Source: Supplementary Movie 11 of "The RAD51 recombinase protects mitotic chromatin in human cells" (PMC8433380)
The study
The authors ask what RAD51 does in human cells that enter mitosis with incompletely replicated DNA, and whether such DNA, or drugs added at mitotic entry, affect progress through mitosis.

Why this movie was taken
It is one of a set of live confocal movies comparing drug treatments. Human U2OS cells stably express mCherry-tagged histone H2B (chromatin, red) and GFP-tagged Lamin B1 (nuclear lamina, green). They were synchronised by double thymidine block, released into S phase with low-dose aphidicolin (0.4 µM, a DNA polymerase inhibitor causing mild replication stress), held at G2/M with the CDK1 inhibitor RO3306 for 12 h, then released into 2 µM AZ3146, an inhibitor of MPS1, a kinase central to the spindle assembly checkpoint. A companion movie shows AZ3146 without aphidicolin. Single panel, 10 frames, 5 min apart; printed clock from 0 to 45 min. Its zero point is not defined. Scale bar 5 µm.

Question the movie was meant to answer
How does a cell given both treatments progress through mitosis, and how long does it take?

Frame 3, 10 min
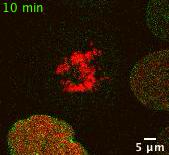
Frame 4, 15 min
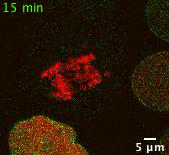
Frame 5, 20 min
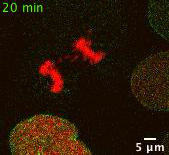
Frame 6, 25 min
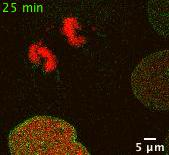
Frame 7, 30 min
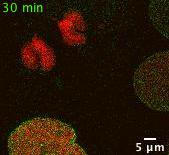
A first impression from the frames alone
One outlying chromatin piece may be traceable from prometaphase to the end, left at a pole and never rejoining a nucleus. Seen: a small H2B piece lies off the flank of the mass at 10 and 15 min and off the outer flank of one chromatid set at 20 min. A speck lies poleward of that same set from 25 to 45 min. By eye these positions form a plausible track, with the piece moving less than the bulk chromatin between 20 and 25 min. The gap to the daughter then widens by several micrometres between 25 and 30 min and does not close. Known: MPS1 inhibition impairs congression, and a lone chromosome can form a micronucleus. Inference: the piece was already outside the mass before sister separation, so it is more likely an uncongressed chromosome than a broken bridge. Its poleward position, opposite the mouth of the nuclear cleft, suggests it stayed near a spindle pole. An acentric fragment pushed outward is the alternative. The link across the 20-25 min gap is uncertain.

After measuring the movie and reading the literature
Stray chromatin speck persists outside a daughter nucleus
In one human cell hurried through division after mild replication stress, a small chromatin speck stays outside one daughter nucleus for the last 20 minutes filmed, but it cannot be traced back to a particular stray piece seen before the chromosomes separated.

First, what failed: the proposed single track from prometaphase to the end was tested and is not established, and the tests of cause (centromere, spindle pole, z-stack) cannot be run on this movie.

What is seen, in 1 of 1 cell: from 25 to 45 min (5 of 5 frames) a small H2B speck stays outside the upper daughter, 10-19 robust SD above background, with red contrast above all 400 random positions per frame. Its gap to the daughter goes 3.5, 4.5, 5.7, 4.7, 5.9 µm; it stays open, but the 25-30 min step is about 1 µm, not several. Its signal is about 1-2% of a daughter's, so a chromosome, chromatid or large fragment would all fit.

The early half is ambiguous. Two pieces lie outside the mass at 10-15 min, not one. Between 20 and 25 min both chromatid sets move together about 6 µm while neighbouring nuclei stay put. The first reader's piece, P1, predicts the speck to 1.3 µm if it stood still in the image, but misses by 6-7 µm if it moved with the sets. The unmentioned piece, P2, predicts it to 1.2-3.6 µm if it moved with the sets, but misses by 12.3 µm if it stood still. P2 is unresolved at 20 min, and the speck later moves independently of the set, so neither frame is privileged.

Lamin signal is suggestive only. Green is centred on the speck and above all matched positions at 30 and 35 min, but not centred at 25, 40 or 45 min, and P1 shows comparable green at 20 min, before a lamina is expected.

Uncongressed chromatin left behind at a premature anaphase remains the best explanation (about 0.55), on context. The speck is poleward, not in the midzone, and the one AZ3146-only cell also divides with unaligned chromatin, though it keeps no detached speck (0 of 1). Outlying pieces before or at anaphase occur in 3 of 5 other movies, a persistent detached speck in 1 of 5; the untreated cell shows none, and the aphidicolin-only cell has one early piece that congresses. An acentric fragment or unrelated debris is not excluded.

The paper does not describe this speck, but Supplementary Fig. 6h scores about 85% aberrant mitoses with AZ3146, with or without aphidicolin, and 6i pictures detached bodies. PMC9300461 already shows, with markers and many cells, that MPS1 inhibition gives misaligned chromosomes, worst near poles, which often enter micronuclei. Nothing beyond one ordinary example is left as new.

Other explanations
1. Acentric fragment after replication stress, about 0.2. For: aphidicolin pretreatment; bridge chain at 20 min. Against: signal is also compatible with a whole chromatid; AZ3146 without aphidicolin gives unaligned chromatin. Test needed, not possible here: centromere marker.

2. Broken bridge or midzone laggard, about 0.1. For: a real bridge at 20 min. Against: the bridge-like residue is on the other side at 25 min and the speck is poleward. Test needed: denser frames.

3. Unrelated debris or another cell's material, about 0.15. For: it moves independently of the daughter set, with steps up to 3.2 µm, and the cell outline is unreliable after 20 min. Against: H2B-positive in 5 of 5 frames, green centred on it in 2 of 5. Test needed: z-stack, cell outline.

4. Noise or compression: excluded for 25-45 min, but not strictly for P1 at 15-20 min, where ringing near the mass is similar in strength (false peaks up to 15.7 SD in frame 2).

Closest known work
Nearest: PMC9300461 (opened at passages). Low-dose MPS1 inhibitor after G2 synchronisation sends nearly all RPE1 cells into anaphase with misaligned and lagging chromosomes; those starting behind poles mis-segregate most; mis-segregated chromosomes often enter micronuclei. Same: MPS1 inhibition, live imaging, misaligned chromosome fate. Different: centromere/centrosome labels, other inhibitor, no aphidicolin, many cells. Left as new here: only the aphidicolin combination in one cell, with no evidence that it matters.

PMC9066052 (opened at passages): misaligned chromosomes outside the spindle zone mis-segregate and form micronuclei; CENP-E inhibition and long delay instead.

PMC2858645 (opened at passages): MPS1 inhibition, severe misalignment in about 70% of cells.

PMC6008333 (opened at passages): MPS1 inhibitor shortens mitosis; less close.

PMC8433380 (source, opened at passages): Supplementary Fig. 6h,i scores the same class.

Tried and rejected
Single track P1 to speck: not accepted; it fits only in image coordinates (1.3 µm) and misses by 6-7 µm when moved with the sets. Single track P2 to speck: not accepted either; it fits only with the sets (1.2-3.6 µm), misses by 12.3 µm in image coordinates, and is unresolved at 20 min. Stage drift as cause of the set shift: rejected, neighbours stay still. Noise as source of the late speck: rejected. Lamin-positive micronucleus: downgraded to suggestive after co-localisation and control pieces. P1 rejoining the set at 25 min: its predicted place is at the set's edge, undecidable. Automated peak comparison across movies: set aside, thresholds not comparable with clipped backgrounds. Cell outline from diffuse green: unreliable after 20 min.

